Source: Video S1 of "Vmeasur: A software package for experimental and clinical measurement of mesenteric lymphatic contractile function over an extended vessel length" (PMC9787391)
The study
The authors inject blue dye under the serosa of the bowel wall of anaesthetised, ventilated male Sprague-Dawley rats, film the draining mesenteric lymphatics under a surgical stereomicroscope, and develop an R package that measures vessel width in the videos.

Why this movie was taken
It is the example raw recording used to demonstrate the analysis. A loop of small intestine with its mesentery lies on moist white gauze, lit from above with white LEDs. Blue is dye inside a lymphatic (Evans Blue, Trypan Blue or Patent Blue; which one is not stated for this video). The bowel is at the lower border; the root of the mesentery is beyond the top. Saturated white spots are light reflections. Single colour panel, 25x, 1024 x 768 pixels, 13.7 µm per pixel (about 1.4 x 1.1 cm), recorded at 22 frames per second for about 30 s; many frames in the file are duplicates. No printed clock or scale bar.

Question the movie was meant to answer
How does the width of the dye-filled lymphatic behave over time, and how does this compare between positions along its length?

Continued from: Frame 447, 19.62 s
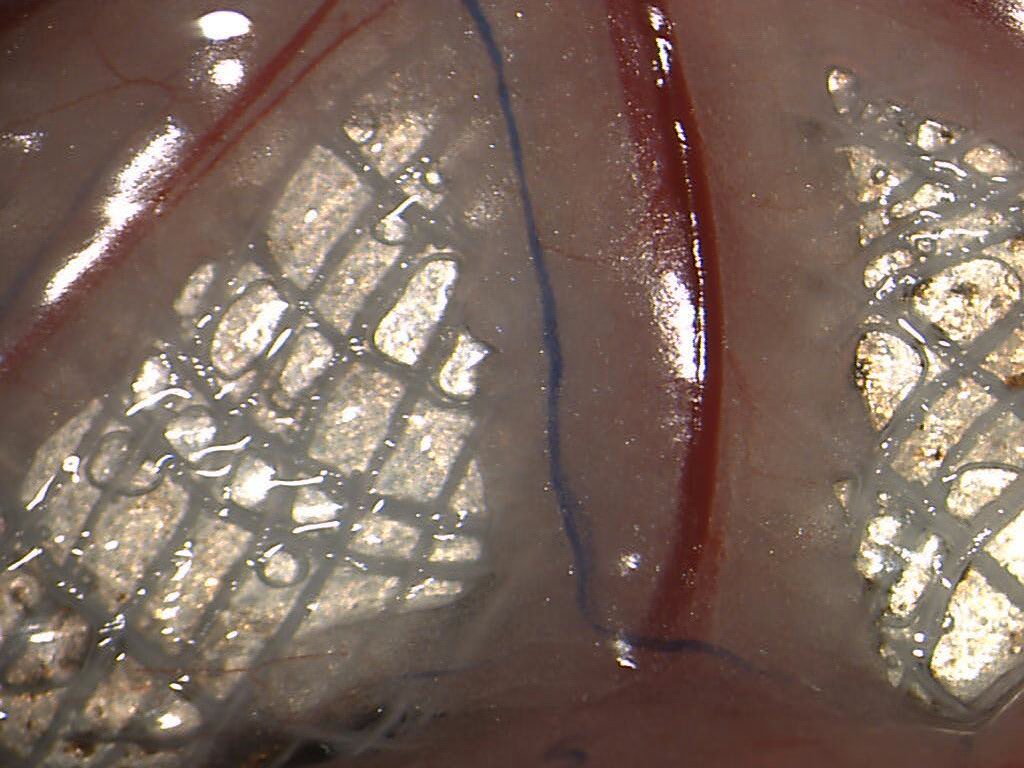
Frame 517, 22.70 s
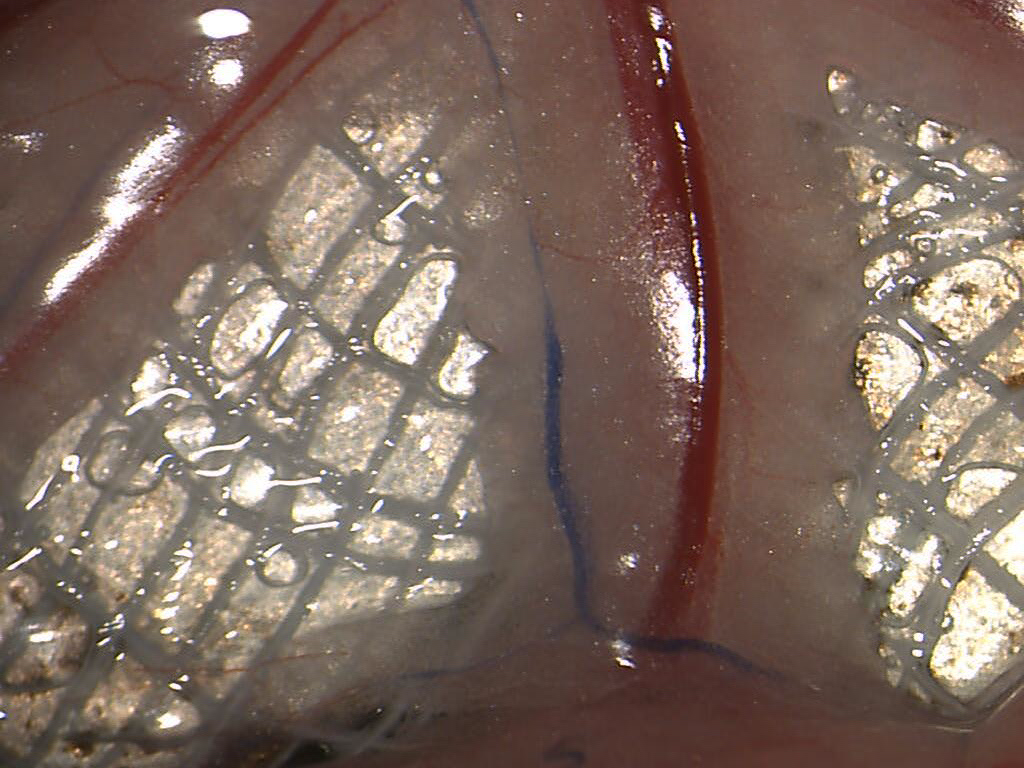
The root-side lymphangions begin their fourth systole seen from its start. Their lumen stays broad until about 21.2 s, narrows clearly by 22.2 s and is a barely traceable thread by 22.7 s. Onsets near 3.2, 8.8, 14.9 and 21.2 s keep the interval at about 6 s.

The narrowing is not simultaneous: the part midway along the root side leads at about 21.7 s, and the rootward end and the stretch beside the bulge follow at about 22-22.2 s. Contraction therefore probably spread both ways from midway, as the action potential passed between coupled muscle cells. In rat mesenteric lymphatics such waves run in either direction (PMC12148206), while valves keep flow directed rootward. Stronger filling at the two ends could also delay their narrowing.

Below the bulge, the middle stretch has been regaining width since about 19.5 s and continues to do so during this systole, so the wave has not crossed the bulge this time. That fits diastolic filling behind a closed valve, though some backflow remains possible. The bowel-side segment darkens and lengthens again, and the tributary across the bend can now be followed faintly to its junction, so both are probably supplying or holding new lymph.

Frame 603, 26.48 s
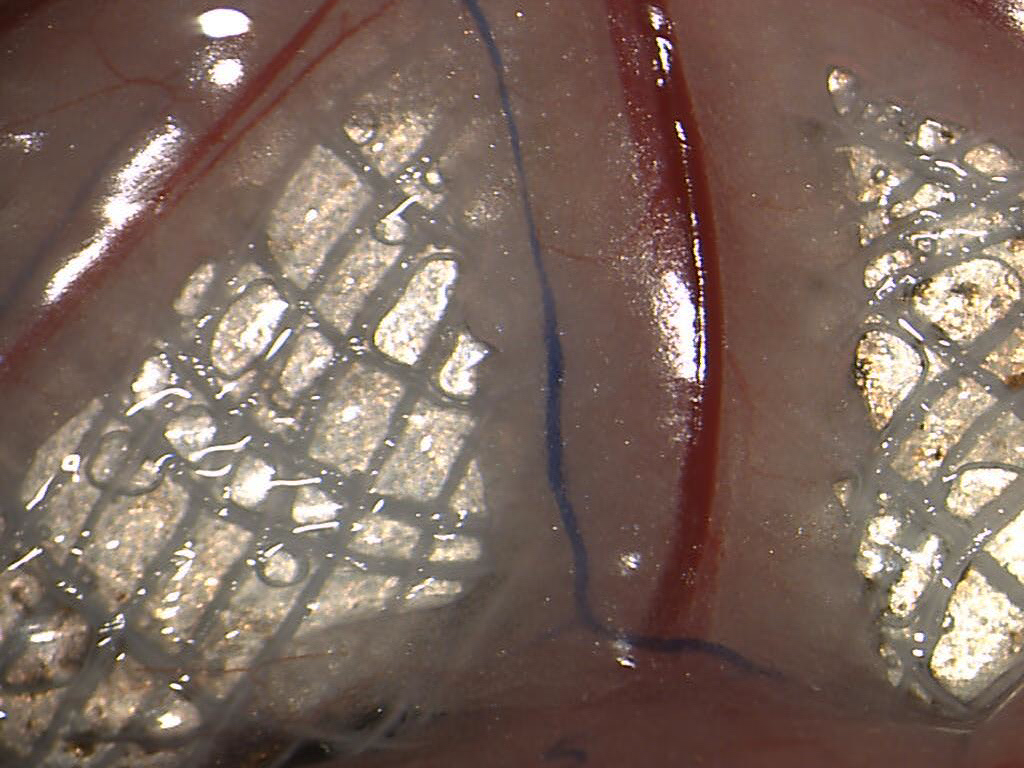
The root-side lymphangions complete their fourth systole, then relax and refill. Their lumen is barely traceable near 23.3 s, the emptiest of any cycle so far, starts darkening around 24 s and widens to only about 100-145 µm by 26.48 s. Refilling near 0.6, 6, 12, 18 and 24 s keeps the rate near 10 per minute, but this filling is slower than before, taking about 1.5-2 s rather than 1 s to get half-way.

The part beside the bulge and the rootward end widen first, and the part midway, which contracted first, widens last. Relaxation therefore does not simply follow contraction down the vessel; the midway part may hold its contraction longest or be the hardest to distend. The bulge is still distinct while lymph fills above it, so the suspected valve need not be closed whenever the bulge shows; its sinus may simply be wide.

The vertical stretch above the bend slims modestly, fitting transfer of lymph upward. The outer part of the tributary across the bend fades near 26 s, while its end at the junction stays dyed, so it has probably passed lymph toward the main vessel, though movement of the bowel edge could also hide it. The bowel-side segment stays filled.

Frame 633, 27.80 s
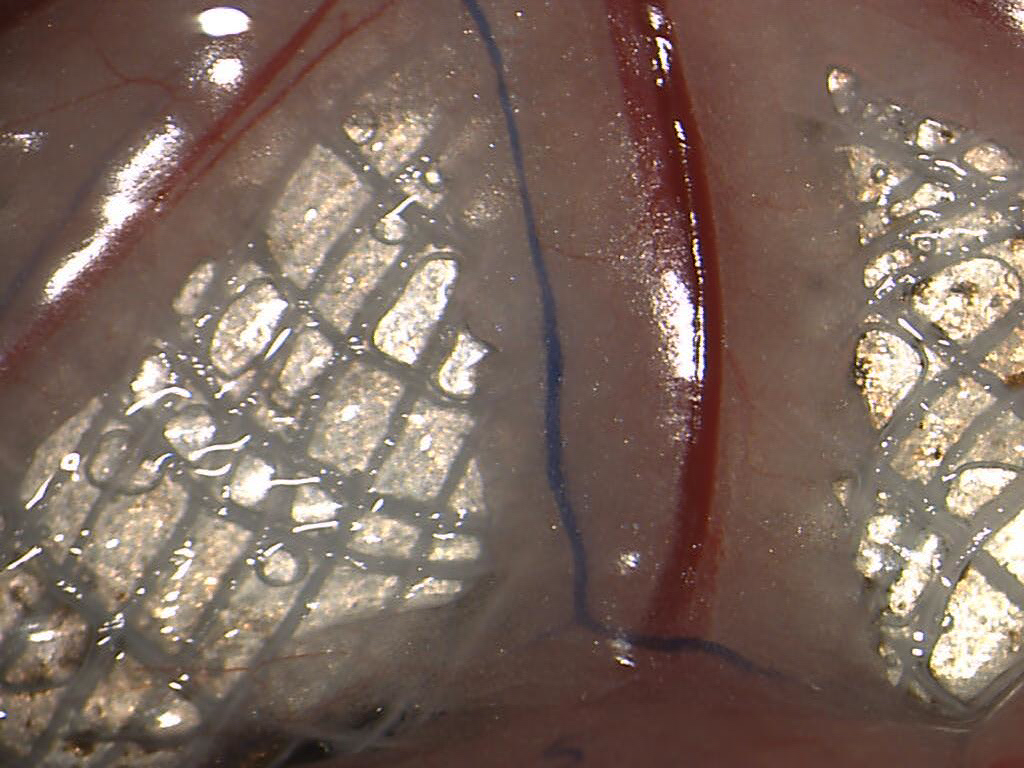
The root-side lymphangions are still in diastole and still filling slowly. Their column widens from roughly 100-145 µm to about 125-160 µm and darkens by about a fifth, so it has not yet reached a filling limit. The step at the bulge softens while the middle stretch remains full, which fits two chambers joined through an open valve, though no leaflets can be seen.

No narrowing has begun by 27.8 s, although the last systole started near 21.2 s. This interval is therefore already at least about 6.6 s, longer than the earlier ones, so the pacemaker is only approximately regular. The slow filling this time may have delayed the stretch that triggers firing, but beat-to-beat variation would look the same.

The bowel-side segment stays filled, with a faint dyed tail extending slightly further along the bowel. That suggests continued inflow, though small movements of the bowel edge could also expose it.

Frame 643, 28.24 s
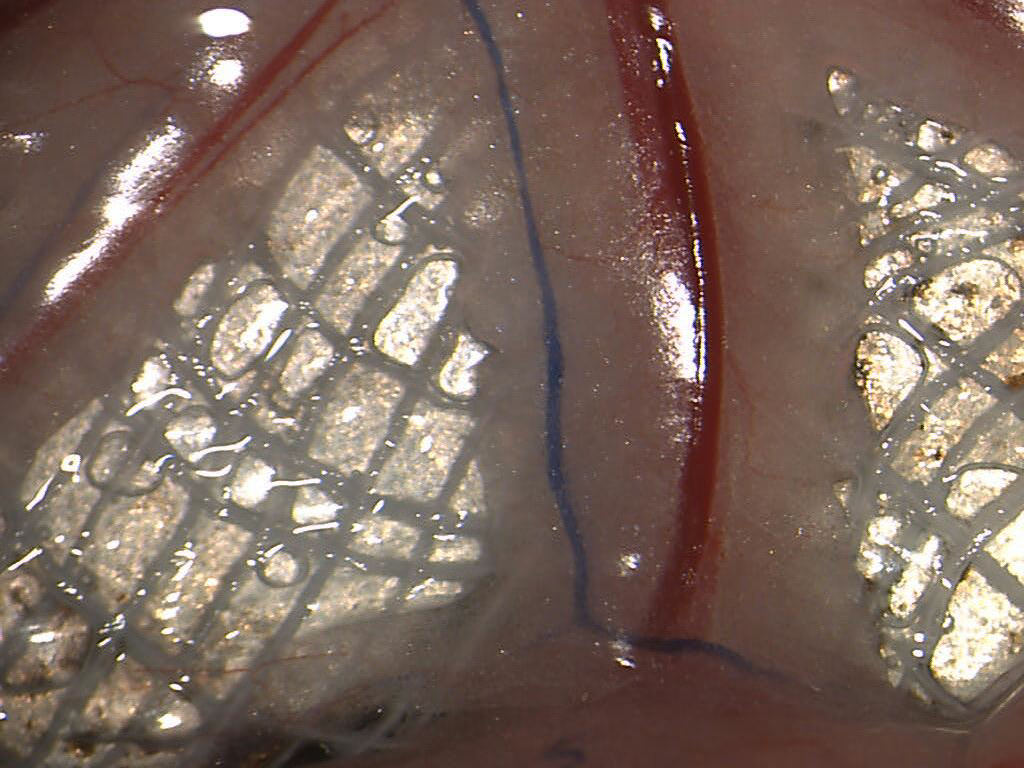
The root-side lymphangions remain in late diastole, with no sign of a fifth systole yet. Their lumen keeps its width and if anything holds slightly more dye than at 27.8 s, while the middle stretch below the bulge stays full and the large blood vessels keep their width. Filling is therefore still creeping on, probably driven by a small pressure difference across the open connection to the middle stretch.

The last systole began near 21.2 s, so this interval has reached about 7 s, longer than the 5.6-6.3 s of earlier cycles. The muscle membrane is probably still drifting toward threshold; slow filling, and therefore slow stretch, could explain the delay, but membrane potential is not visible and ordinary variation would look the same.

The bowel-side segment stays filled, but its faint outer tail is harder to trace. The bowel edge shifts slightly there, so this need not be emptying.

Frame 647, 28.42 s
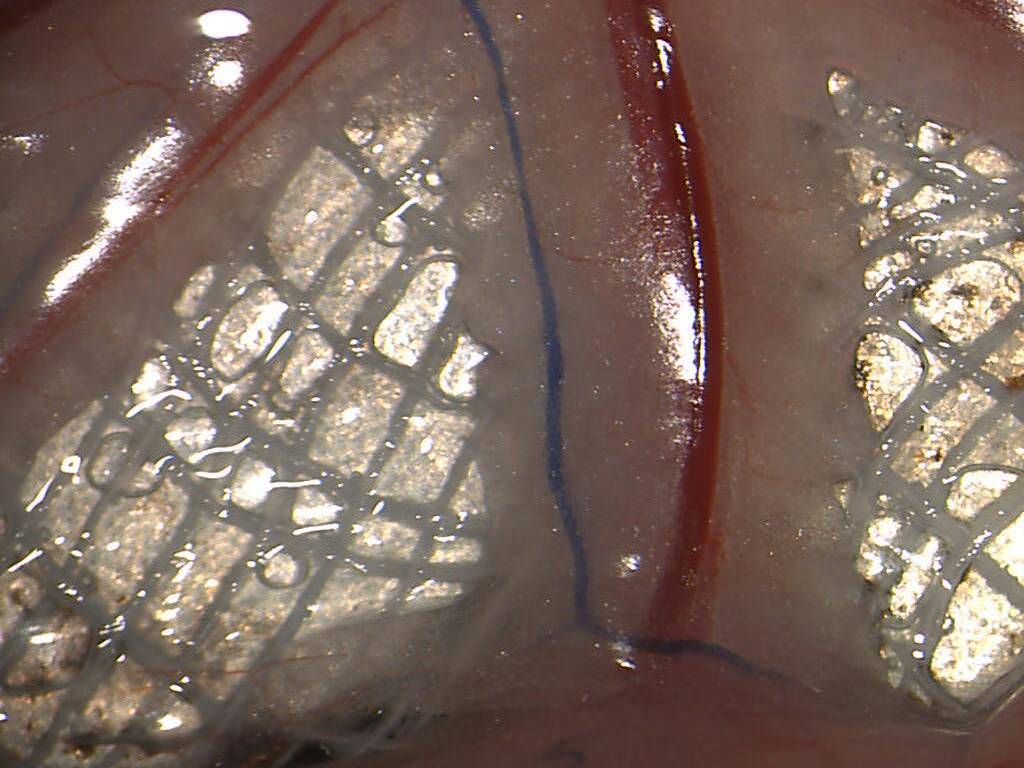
The root-side lymphangions do not visibly contract over this 0.18 s and remain in late diastole. Their lumen is as wide and dark as at 28.24 s, roughly 125-170 µm, and the column from the bulge downward keeps its full width. The two chambers are therefore probably still joined through an open valve, with little pressure difference left between them, though no leaflets can be seen.

The delay beyond the earlier rhythm continues to grow, which fits a pacemaker whose next firing depends partly on how fast the chamber is stretched.

The bowel-side segment stays filled, and the large blood vessels hold their width. The whole scene, gauze included, begins a slight shift, so small changes in outline here are not contraction.

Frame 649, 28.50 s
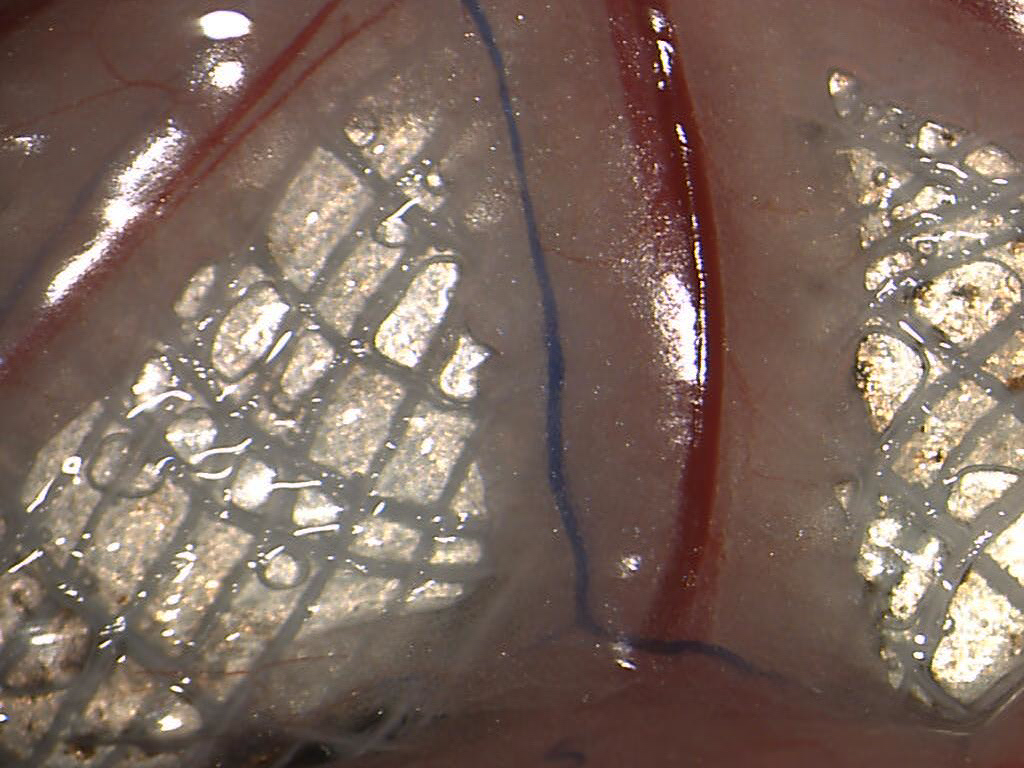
The lymphatic does not visibly change beyond frame-to-frame variation over this 0.08 s, so the root-side lymphangions are still in late diastole. The root-side lumen remains a dark, continuous column, as full as at any time in this cycle. The middle stretch below the bulge stays full, and the bowel-side segment and large blood vessels hold their width.

No systole has begun some 7.3 s after the last onset. The chamber is therefore filling for longer than before, yet its lumen is still a little narrower than at the end of the first two fillings. That fits slower inflow in this cycle, which would also delay the stretch that helps trigger firing, though neither inflow nor membrane potential can be seen here.

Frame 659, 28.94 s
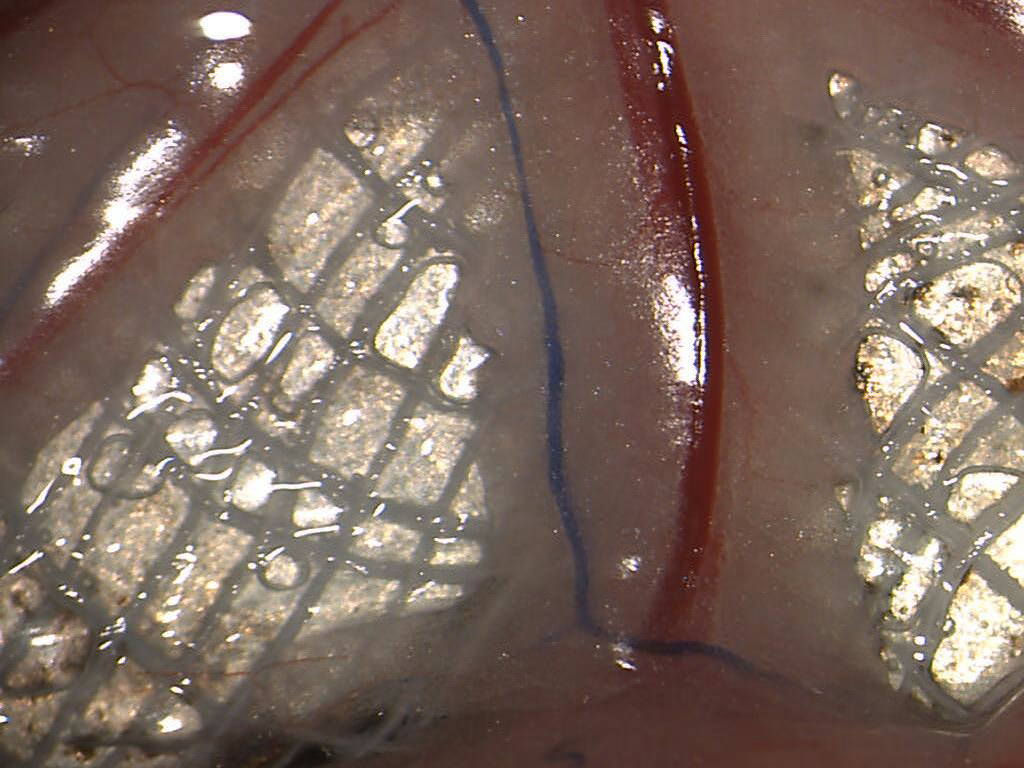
The root-side lymphangions are just entering their fifth systole. Their lumen stays full until about 28.85 s, then pales by about a tenth by 28.94 s, so far only in the part midway along the root side, where width falls only slightly, to about 115-135 µm. The rootward end and the part beside the bulge have not yet narrowed. The middle stretch stays full and the large blood vessels hold their width. The pacemaker has probably fired midway, with calcium entry and cross-bridge force just beginning to overcome the pressure of the lymph inside.

With onset near 28.9 s, the interval is about 7.5 s, against 5.6-6.3 s before, so the pacemaker slows in this cycle. The preceding slow filling may explain this, since stretch promotes firing, but one long interval could also be chance.

The midway part also led in the earlier systoles, so the site of origin looks stable. The bowel-side segment stays filled, again out of phase with the root side.

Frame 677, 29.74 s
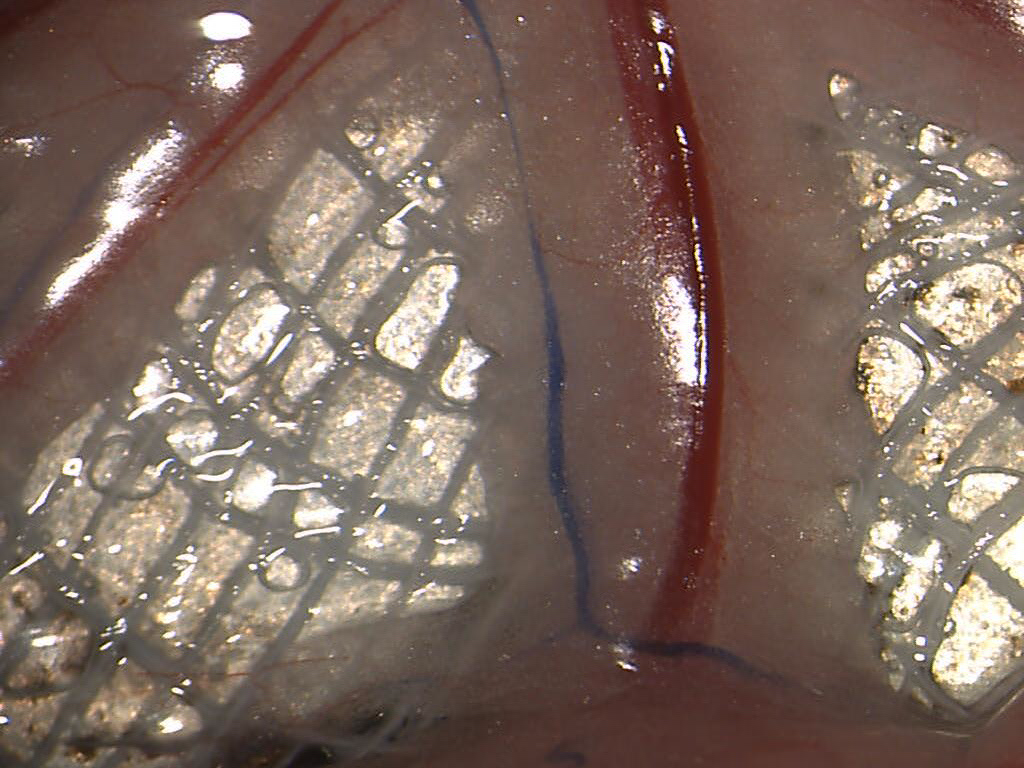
The root-side lymphangions are in the fast ejection phase of their fifth systole. Their lumen narrows quickly from about 29.1 s and is a pale thread of roughly 80-110 µm by 29.74 s, still about 135 µm just above the bulge, while the column below the bulge stays full and the large blood vessels hold their width. Muscle shortening is probably driving lymph rootward, with the suspected valve at the bulge holding back the column behind.

Narrowing is again uneven. The part midway along the root side is half-way closed by about 29.25 s, the rootward end by 29.45 s and the stretch just above the bulge only by about 29.6 s. Excitation probably spreads both ways from midway, as in the four systoles before, covering about 2 mm in 0.2-0.4 s. Lymph displaced into the ends could also delay their narrowing, so this speed is only a rough lower limit for conduction.

The bowel-side segment stays filled, so positions along this vessel still do not contract together.

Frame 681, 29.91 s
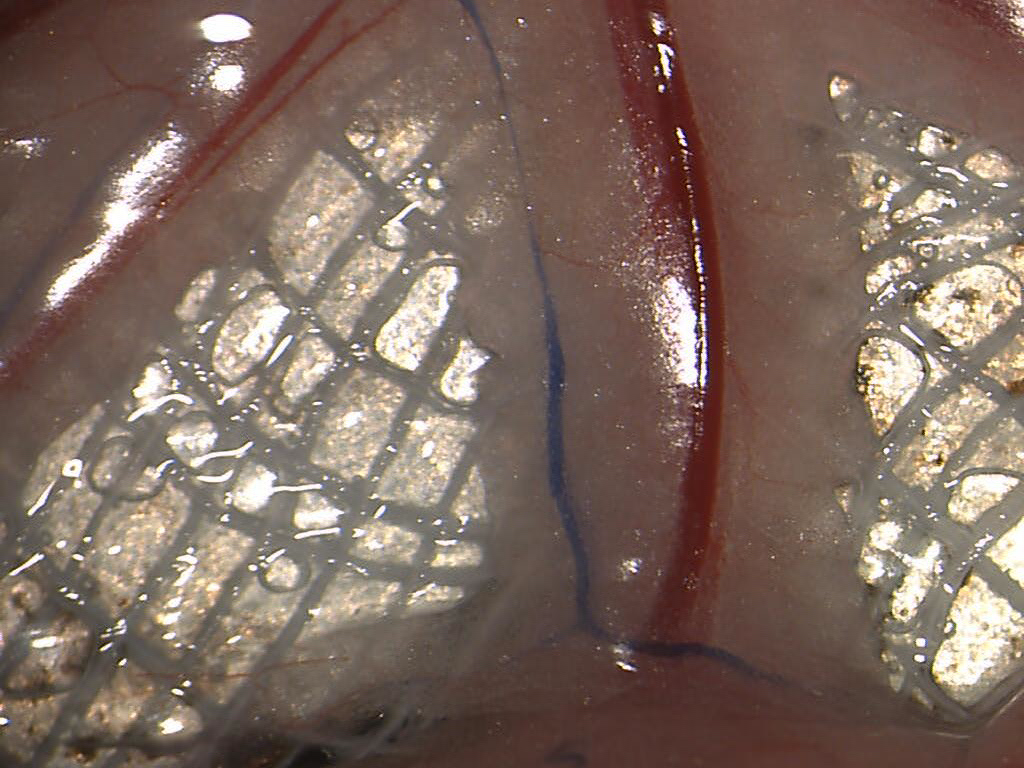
The root-side lymphangions are in late ejection of their fifth systole. Over this 0.17 s, their lumen becomes slightly thinner and paler, most clearly at the rootward end, and the taper just above the bulge narrows a little, while the middle and bowel-side stretches stay filled. The change is small, but it continues the narrowing that began near 28.9 s. The muscle is probably still shortening against a lumen that now holds little lymph, so each further moment of contraction expels less. The lumen is not yet as empty as in the fourth cycle, and no relaxation has begun.

The two ends of the root-side stretch are catching up with the midway part, which fits excitation spreading both ways from there, although their greater filling could also explain the delay. The second lymphatic, beside the neighbouring blood vessels, remains faintly dyed without visible change, so it does not share this contraction.

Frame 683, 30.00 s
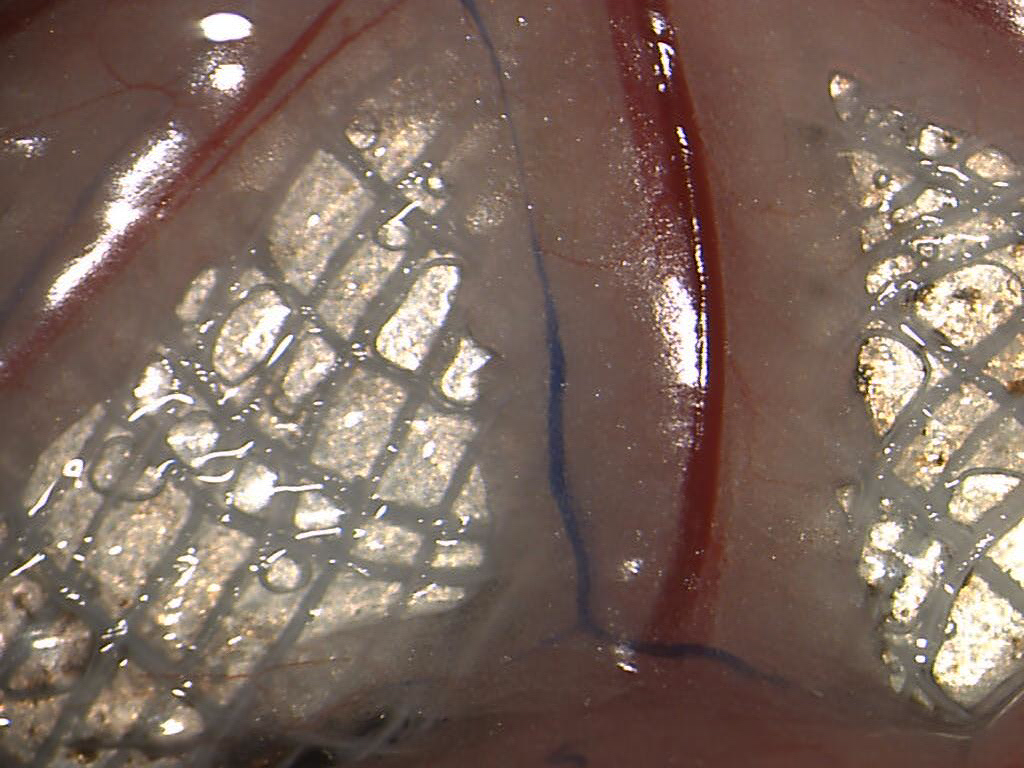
The root-side lymphangions are still in late ejection of their fifth systole as the recording ends. Over this 0.09 s their thread-like lumen and the taper above the bulge become at most marginally thinner, within frame-to-frame variation. The middle and bowel-side stretches stay filled and the large blood vessels hold their width; the whole scene shifts slightly, which is not a vessel response. The muscle is probably still holding tension, and this cycle's emptying and relaxation lie beyond the movie.

Five onsets, near 3.2, 8.8, 14.9, 21.2 and 28.9 s, average about 6.4 s apart, or 9-10 contractions per minute, with intervals lengthening from 5.6 to about 7.5 s. Along the vessel, width behaves differently by position: the root side nearly empties each cycle, the middle slims by about a quarter only early in the movie and after the third systole, and the bowel side emptied twice, once alone and once after the middle. This fits chambers with partial electrical coupling, so that most contractions stop at the bulge and an occasional one may pass it, though gut movement may contribute near the bowel.

